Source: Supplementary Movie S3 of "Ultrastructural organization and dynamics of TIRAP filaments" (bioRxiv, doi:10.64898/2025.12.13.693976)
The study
The authors examine how the human Toll-like receptor adaptor protein TIRAP assembles and how its N-terminal phosphoinositide-binding motif and membrane lipids affect this, using cryo-EM, artificial membranes and cell imaging.

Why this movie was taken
It belongs to a cell-free test of TIRAP on glass-supported lipid bilayers with or without the lipid PIP2. Here the bilayer is neutral DOPC only (100 mol%), with 10 µM purified wild-type His6-TIRAP labelled with 1 µM Dy547-trisNTA, imaged by TIRF at 37°C. It is a processed version of a raw movie: labelled structures were separated from background by a trained classifier and thinned to their centrelines (skeletonized). Blue marks these centrelines, not raw fluorescence; brightness reflects the sum over each time bin. Single panel. Recorded at 1 frame per second and binned in groups of 50 frames; the printed clock runs from 50 s to 400 s. Scale bar 2 µm.

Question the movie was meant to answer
Do the number, shape, length and arrangement of TIRAP structures on a neutral membrane change over time, and if so how?

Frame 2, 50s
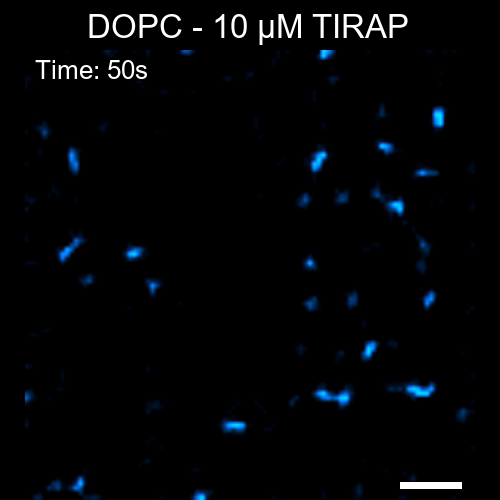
TIRAP is the adaptor that links activated Toll-like receptors such as TLR4 to MyD88. Its N-terminal motif binds phosphoinositides, especially PIP2, and brings it to the plasma membrane, while its C-terminal TIR domain binds other TIR domains. In earlier in vitro work, TIRAP TIR domains polymerised into filaments that could template MyD88 assembly. Here, full-length TIRAP meets a bilayer of DOPC alone, with no receptor, MyD88 or PIP2, so the experiment asks how far TIRAP can assemble near a membrane lacking its preferred lipid anchor.

In the first 50 s bin, TIRAP has already formed assemblies at the bilayer, but they are sparse, short and mostly separate. A few dozen are detected, many only about half a micrometre long and the longest about 1 µm. Some are straight rods and others are bent; none forms a network. The brighter centrelines were probably detected repeatedly in one place, suggesting stable, fairly immobile assemblies, whereas the faint ones may be transient, mobile or only occasionally detected. Because thinning discards width and fluorescence, the shortest segments could be compact clusters rather than filaments. Probably these are early nuclei or short oligomers, though preformed aggregates settling from solution remain possible.

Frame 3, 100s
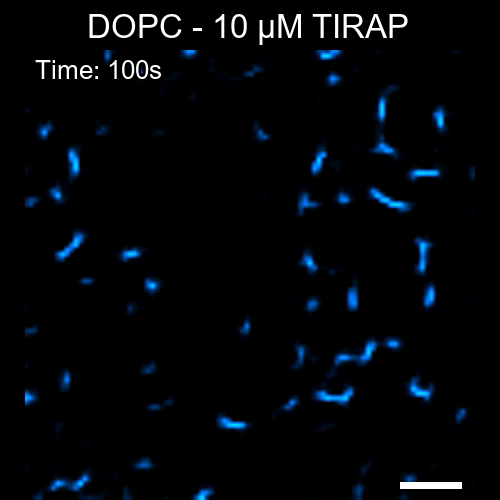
TIRAP is now assembling further at the neutral bilayer, both by starting new structures and by extending existing ones, so PIP2 is not strictly required for this step. Many of the faint spots from the first bin persist in the same places and are now stronger or rod-like, which makes them more likely early assemblies than the transient detections I had allowed for. In several places, neighbouring spots have become one continuous line, including a gently curved one about 1.3 µm long and a kinked one about 1.6 µm long, while other rods barely change and one near the lower right looks shorter.

The fixed positions suggest assemblies held at the surface that gain TIRAP from solution, probably through TIR–TIR contacts. The filled gaps could reflect growth at the ends or joining of neighbours, but a dim, sparsely labelled filament crossing the classifier's threshold would look the same. The few T- or hook-shaped centrelines may be contacts between filaments rather than true branches, and there is still no network.

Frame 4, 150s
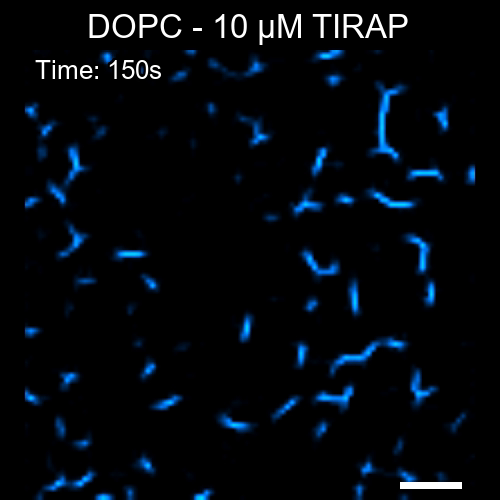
TIRAP assembly on the neutral bilayer now shifts toward longer structures, by extension and by linking of neighbours, while some new short ones still appear. In the upper right, a rod and the T-shaped piece below it have become one line nearly 3 µm long along its path. The kinked chain lower down has taken in the spot beside it and is now almost as long. Isolated rods lengthen too, and one compact spot has become a hook, so linking alone does not explain the growth.

The gap between the rod and T already held faint signal at 100 s, so subunits probably filled in a weakly detected bridge, rather than two mobile pieces colliding. Bends persist at the old junctions, as expected if surface-held segments join at angles. Forks are more common and could be filament contacts or side growth, but thinning a wide end also makes spurs. Several rods barely change, and the centre-left stays nearly empty, so growth is uneven, perhaps set by where the first assemblies landed.

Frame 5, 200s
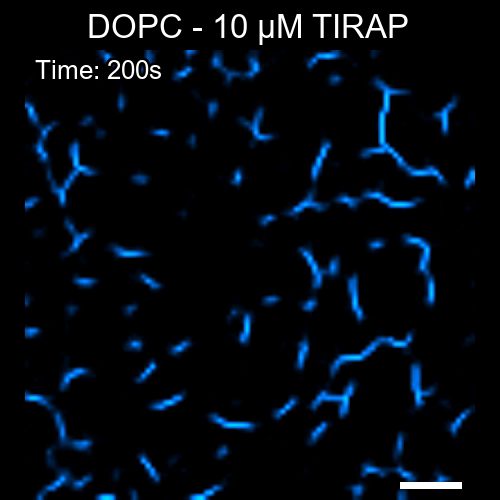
TIRAP is now building connected chains on the neutral bilayer while still adding short assemblies, so PIP2 is not needed for several-micrometre structures. The long upper-right line has joined the rod below it to span roughly 4 µm, the hook beneath has met its neighbouring rod, and pieces along the left edge have linked into a branched chain. The joined pieces kept their places, so TIRAP probably fills the gaps by adding at surface-held ends, though dim bridges crossing the detection threshold remain possible.

The central cup is informative: one arm now extends straight past its bend while its link to the other arm has weakened. That bend was probably a contact between separate filaments, and not every connection is consistently detected. Isolated rods also lengthen. Several faint spots have strengthened, including in the sparse centre-left, so nucleation there looks delayed rather than absent. Chains are local; there is no field-wide network.

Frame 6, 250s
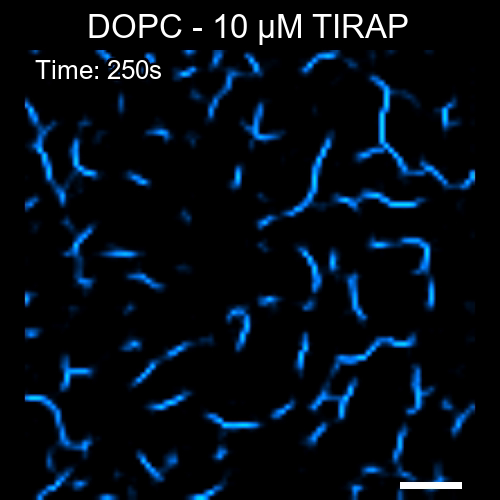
TIRAP on the neutral bilayer is now growing mainly by consolidation: neighbours connect into longer filaments, while new starts are few and faint. In the upper centre, a rod and the forked piece below it have become one smooth curve, with the next spot almost joined, spanning about 4 µm. Two roughly aligned rods at lower left now form one line, the upper-right chain has reached the rod at the field edge, and a spot has lengthened into the neighbouring hook.

These near end-to-end joins fit subunits filling the gaps, or surface-held ends annealing, though a dim continuous filament becoming detectable remains possible. The smooth curve suggests that TIRAP filaments can bend, so not every junction stays kinked as I stressed earlier.

Two side connections become harder to detect. The central cup's arms no longer trace as one, and a crosslink in the left chain has faded while its main strands persist. In the unthinned fluorescence of this field the left crosslink is dimmer but still present, so this is weakening rather than proven release. The cup shows a deeper dip between two separate bright assemblies there, which fits a loose contact. The centre-left stays sparse.

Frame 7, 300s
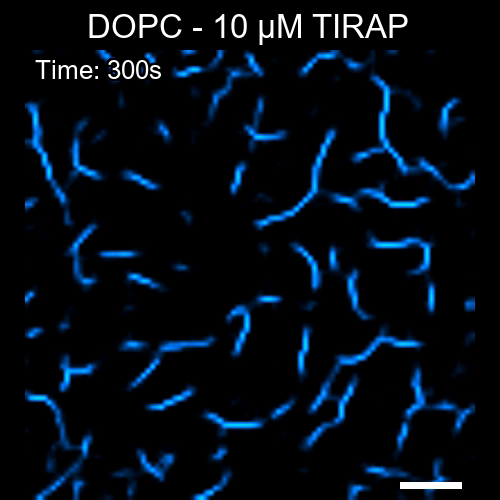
TIRAP on the neutral bilayer keeps consolidating, but existing filaments now also rearrange, and few new ones start. The upper-centre curve has absorbed its end spot into a continuous filament about 4.5 µm long. At lower right, a strand has joined the rod below it while its crosslink to the parallel strand faded, and nearby rods have linked into a forked chain. Several isolated rods lengthen slightly. The left chain has lost its traced side spur and runs straighter, although the spur and the lower-right crosslink only dim in the unthinned fluorescence, so lateral contacts weaken here without clearly letting go.

The lower-left line I called joined now kinks sharply, because its upper part lies nearly level and extends away from the lower rod. It was probably a flexible joint or two touching filaments, so attachment to the surface is looser than I suggested; a pivoting segment, or one replaced by new assembly, could explain this.

A short hook near the upper left now traces as only a stub, and a few spots have dimmed. The hook's fluorescence weakens but persists, so it has partly lost signal, by disassembly, lifting from the surface or bleaching, and missed detection exaggerates the change. The centre-left remains sparse.

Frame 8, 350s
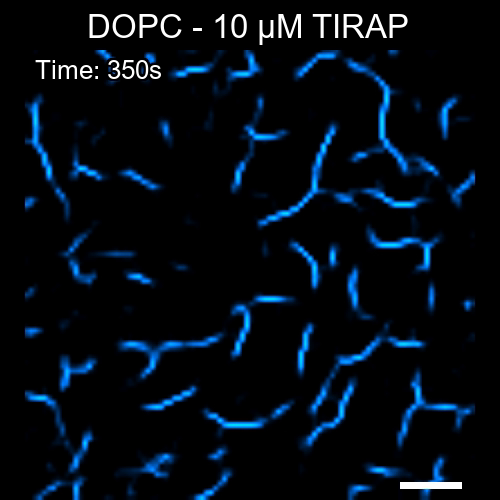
TIRAP on the neutral bilayer is still making connections, while some thin segments dim and little new nucleation is traced. At lower left, the level filament has joined the spot on its left, leaving a Y above the lower limb. The limb traces shorter and steeper, but a dim tail remains along its old line in the unthinned fluorescence, so it has lost signal rather than cleanly shortened. The Y supports a mobile joint, although replacement of part of the limb remains possible. The upper-centre rod has connected to the T above it, and the upper-right chain has gained the piece above it. The oblique rod at lower left and the upper end of the upper-centre curve also extend slightly, so TIRAP is still adding.

Other traced segments fade: a strand over 1 µm long near the top, the long arm of the upper-left hook and the upper-right chain's link near the field edge. In the fluorescence the strand and arm are dimmer but still present, and the chain's link shifts without parting. The brighter filaments hold their signal, so uniform bleaching alone does not explain this. Partial disassembly, lifting from the surface or sparse labelling of thin filaments could do so, with the detection threshold turning modest dimming into apparent loss.

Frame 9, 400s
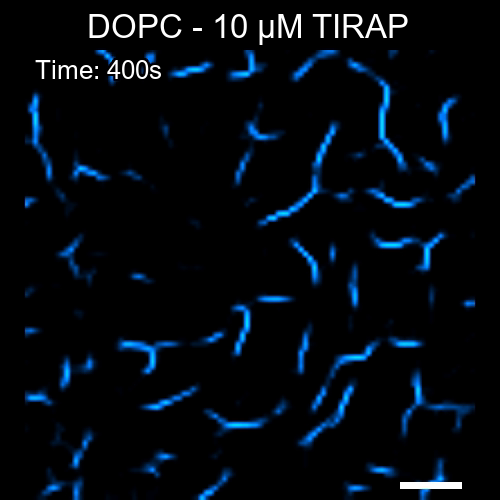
TIRAP filaments on the neutral bilayer largely persist, although the thinned centrelines fragment and give the impression of net loss. Total traced length falls by about a quarter from its level at 300 s: the left chain fades along its lower end, the level rod in the sparse centre-left drops out and the strand above it shrinks to a stub. The lower-left Y, the upper-centre rod's link to its T and the upper-right chain also break in the trace. In the unthinned fluorescence of the same field these segments remain, some clearly dimmer, and the rod is still linked to its T.

The weakening is selective: segments lost from the trace have dimmed by roughly a fifth since 300 s, while the retained ones have hardly changed. Thin filaments probably lose some TIRAP or dye and fall below detection, and diffuse brightening at the lower left makes tracing harder there. That brightening could be dense or out-of-plane TIRAP, or changed background. In the Y, the left arm now runs smoothly into the lower limb, in the fluorescence too, so these two probably form the stronger path. TIRAP thus forms multi-micrometre filaments without PIP2, and local chains outlast the gaps in their traces, but no field-wide network appears.

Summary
TIRAP's TIR domains can bind one another and, in earlier in vitro work, form filaments reversibly and nucleate MyD88 TIR assembly (PMC8110528). In cells, its N-terminal motif holds it at PIP2-containing membrane; the isolated motif also folds on zwitterionic detergent micelles without PIP2 (PMC5320522). Here TIRAP assembled on DOPC without PIP2, receptor or MyD88. At 50 s it formed sparse, mostly separate pieces up to about 1 µm long. By 150 s there were many more, and extension and linking had produced lines of nearly 3 µm. From 200 to 300 s new starts became rarer and neighbours joined into curved or branched chains of more than 4 µm, while many pieces kept their places. Some joints shifted and some crosslinks weakened. After 300 s the traced centrelines thinned and broke, especially on the left, but the matching fluorescence movie shows most of these filaments still present. Probably TIRAP nucleates at or lands on the surface, grows through TIR–TIR contacts and then largely persists, with thin segments dimming. Classification and thinning hide filament thickness, protein amount and dim bridges.

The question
Yes, the structures change. Separate traced pieces rise from about 30 at 50 s to about 70 at 200 s, then level off and fall slightly as they join. Their median length grows from about 0.3 µm at 50 s to 1.2 µm at 350 s. Total traced length rises about sevenfold to a peak at 300 s, then falls by about a quarter by 400 s. Spots and short rods become longer, bent or forked lines, and isolated pieces become local chains, most connected around 250–300 s. The late fall is not good evidence for disassembly, because the lost segments remain as dimmer filaments in the fluorescence of the same field and total detectable filament there does not shrink. No field-wide network forms, and the centre-left stays sparse. Companion movies supply context: on DOPC with 1 µM TIRAP only spots appear, so filament growth depends on concentration. With 5% PIP2 and 10 µM TIRAP the traces form a connected mesh, more than four times as long in total at 400 s. PIP2 is therefore not needed for filaments but was associated with a far denser network in these single fields. The movie cannot show whether the bilayer itself, rather than glass or defects, holds TIRAP.

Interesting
First, growth and dimming coexist. After 300 s the upper-centre curve extends at its upper end and an oblique rod at lower left lengthens, while thin left-hand segments dim by roughly a fifth and bright filaments hold steady. This argues against complete exhaustion of free TIRAP and against uniform bleaching alone; moderate confidence. Unscaled intensities, reduced illumination and washout of free TIRAP would test it.

Second, the level rod at centre-left seems in the trace to shift along its own axis from 150 to 300 s and then to vanish by 400 s. The fluorescence shows something else: its left end grows until it meets the left-hand structures, its right end stays nearly fixed, and it is dimmer but present at 400 s. Growth from mainly one end is a reasonable guess; low to moderate confidence. Sequential two-colour TIRAP would test whether the ends differ.

Third, the lower-left joint changes from a nearly straight line (250 s) to a kink (300 s) and a Y-like form (350–400 s), and the fluorescence shows the same change. Filaments may pivot or exchange partners at loose contacts; moderate confidence for rearrangement, low for mechanism. Unbinned raw movies and correlative electron microscopy could resolve this.

